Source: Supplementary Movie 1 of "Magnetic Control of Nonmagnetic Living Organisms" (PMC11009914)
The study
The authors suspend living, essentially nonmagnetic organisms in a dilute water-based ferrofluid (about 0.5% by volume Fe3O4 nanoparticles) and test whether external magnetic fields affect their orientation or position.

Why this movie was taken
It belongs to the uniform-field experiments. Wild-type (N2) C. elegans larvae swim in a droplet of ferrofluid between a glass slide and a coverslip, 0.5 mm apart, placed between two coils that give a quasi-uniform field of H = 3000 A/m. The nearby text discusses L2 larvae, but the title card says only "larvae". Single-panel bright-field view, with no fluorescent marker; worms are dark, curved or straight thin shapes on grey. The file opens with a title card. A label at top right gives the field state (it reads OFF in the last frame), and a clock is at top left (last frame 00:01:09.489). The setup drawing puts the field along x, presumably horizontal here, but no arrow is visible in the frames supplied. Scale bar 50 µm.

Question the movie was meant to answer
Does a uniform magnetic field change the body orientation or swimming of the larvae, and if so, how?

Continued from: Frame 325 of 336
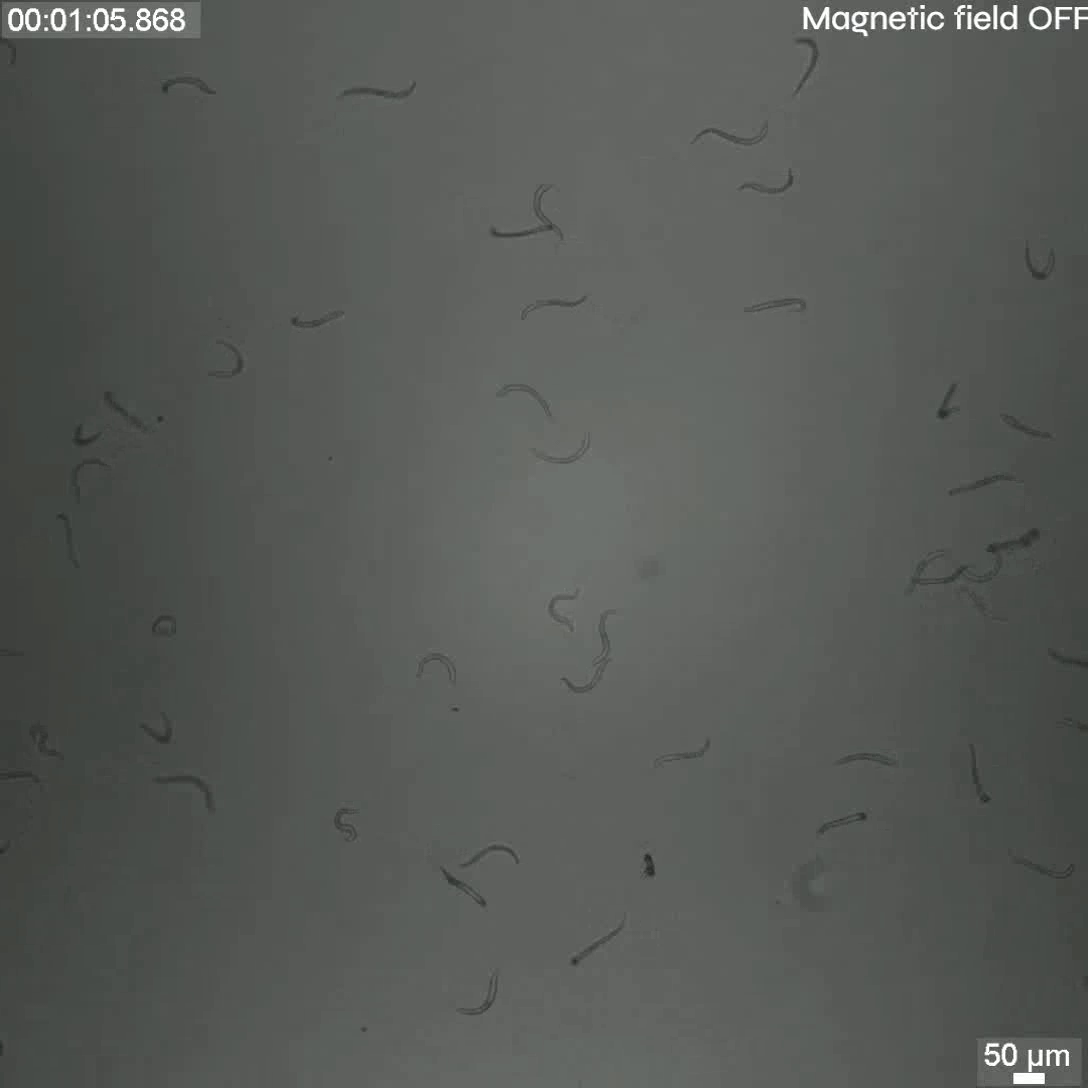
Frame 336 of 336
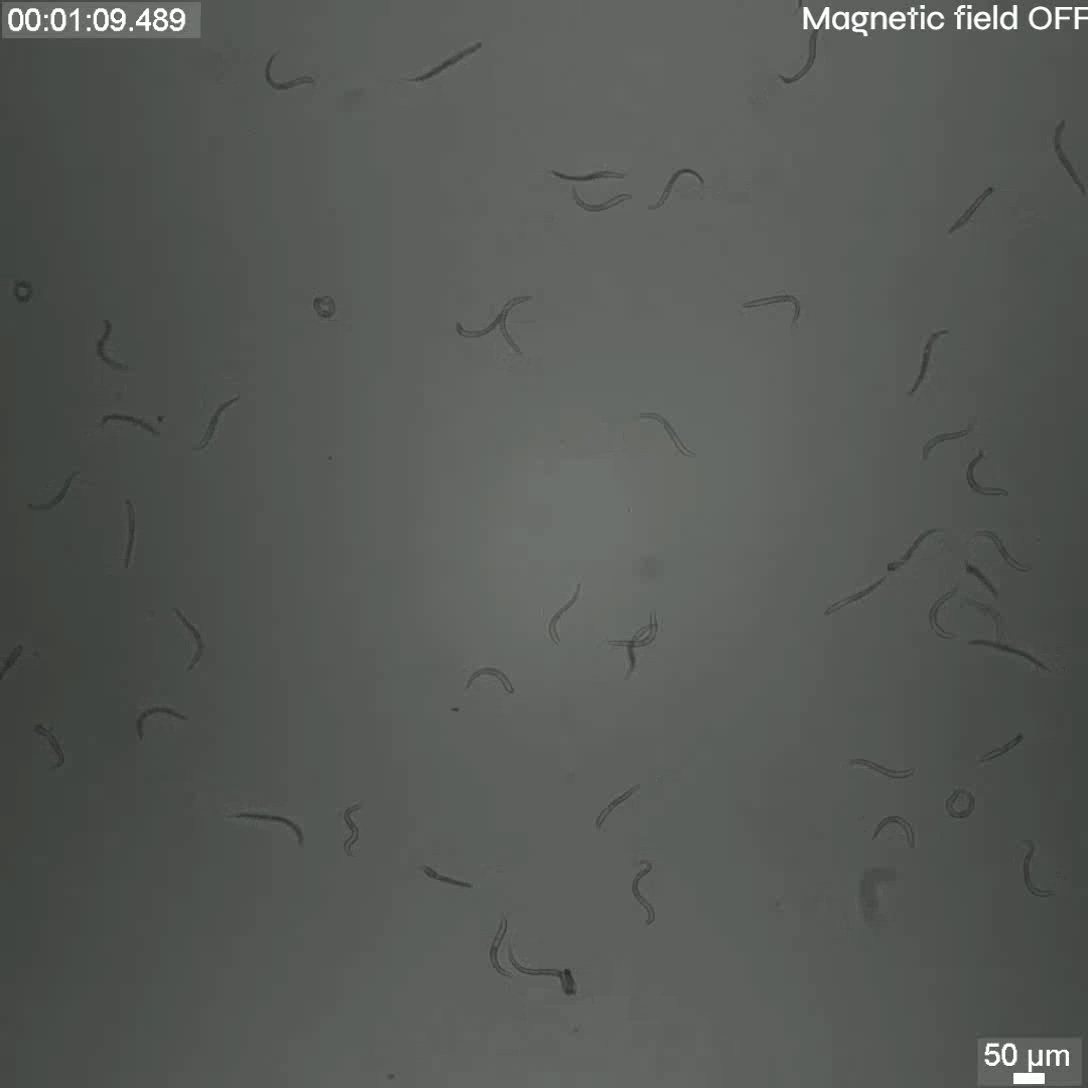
The larvae's own swimming has now erased the shared axis: by 69.5 s, about 7 s after the field went off, steep and oblique bodies, rings and hooks mix with a few along the old direction, and the spread of body axes is again as random as before the field. One larva in the lower group unfolds from a compact, probably tilted posture, then beats while lying mostly across the old axis for about 2 s. Another, at the lower left, keeps near that axis as it advances roughly 150 µm. The nearly straight, weakly moving larva still lies within about 15° of the old axis. This uneven loss fits passive alignment: without torque, each animal keeps its heading until its own strokes change it.

The compact S-shaped larva loosens into a longer, wavy body, continuing its slow reshaping in place.

The off–on–off sequence shows that alignment is reversible and coexists with active bending. Passive torque is the simplest explanation, and the larva that aligned and then stayed near the axis with little stroke supports it. But that is one animal, not fully still, and without immobilized larvae or a ferrofluid-free control neural steering is not excluded.

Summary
Each larva swims by bending its flexible, pressurised body, with dorsal and ventral muscles probably contracting in turn. In magnetized ferrofluid this nearly nonmagnetic body should act as an elongated magnetic hole that is turned toward the field, while its strokes and viscous drag disturb or slow the turn.

With the field off (0–30 s), larvae pointed every way and reversed their bends, with a cycle of perhaps 1 s. The field came on at about 30.1 s. Alignment grew for about 2.5 s and then held level, with about 80% of body axes within 30° of H against about 35% before. Larvae kept bending and wobbled about H, two travelled in opposite senses along it, and tightly curled or steep animals stayed off-axis. The fluid also carried larvae outward along H and inward from the sides for a few seconds, probably as the droplet stretched. Around switch-off (the arrow vanishes at 61.2 s, the label changes at 62.8 s) alignment roughly halved between 61.7 and 62.2 s, then faded to random by 69.5 s while swimming continued. The balance of torque and muscle-driven bending is my inference.

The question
The movie clearly shows that the field reversibly biases body orientation: compare frames 125 and 215 (off), 259–310 (on) and 336 (off again). Alignment is partial and follows an axis, with no preferred direction along it. Swimming continues, with similar displacement per half second in all three periods, though sampling is too sparse to exclude a modest change in beat rate.

It answers how only partly. Fast onset, wobble, opposite travel and stroke-driven loss fit passive torque. One nearly straight larva that hardly beat turned about 17° onto H, stayed there, and remained within about 15° of that axis after switch-off while active larvae scattered; this is the best evidence in the movie, but it is one animal that still flexed. The stretching flow may have helped the first turn, but alignment outlasted it. Steering is not excluded, because there are no immobilized larvae or ferrofluid-free control, and heads cannot be told from tails. Crawling worms showed no directional preference in a blinded replication, even over a strong magnet [PMC9985618], which makes steering less likely.

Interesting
Alignment was lost in two steps, about half within roughly one stroke and the rest over about 7 s. The first step may be bodies swinging freely once torque stops restraining each stroke, and the second true loss of heading. I am moderately confident of the two steps and less of the cause, since the switch-off time is uncertain. Tracking body axes at several field strengths, with swimming and paralysed larvae, would separate them.

Some larvae curl into tight rings, both with the field on and in frame 336, where three closed rings are seen after switch-off. Coiling may let a larva temporarily escape alignment, or be a response to the ferrofluid or confinement; the cause is a guess, and an earlier ring proved to be two overlapping larvae. Counting coils with and without particles and field would test it.

Most bodies measure about 75–120 µm, shorter than a newly hatched L1 (about 200 µm [PMC10939432]) and far shorter than an L2. I suspect a scale error, because tilt would not shorten so many animals; distances and speeds given here share that doubt. Length affects both torque and drag, so recalibrating and staging by gonad anatomy would help.

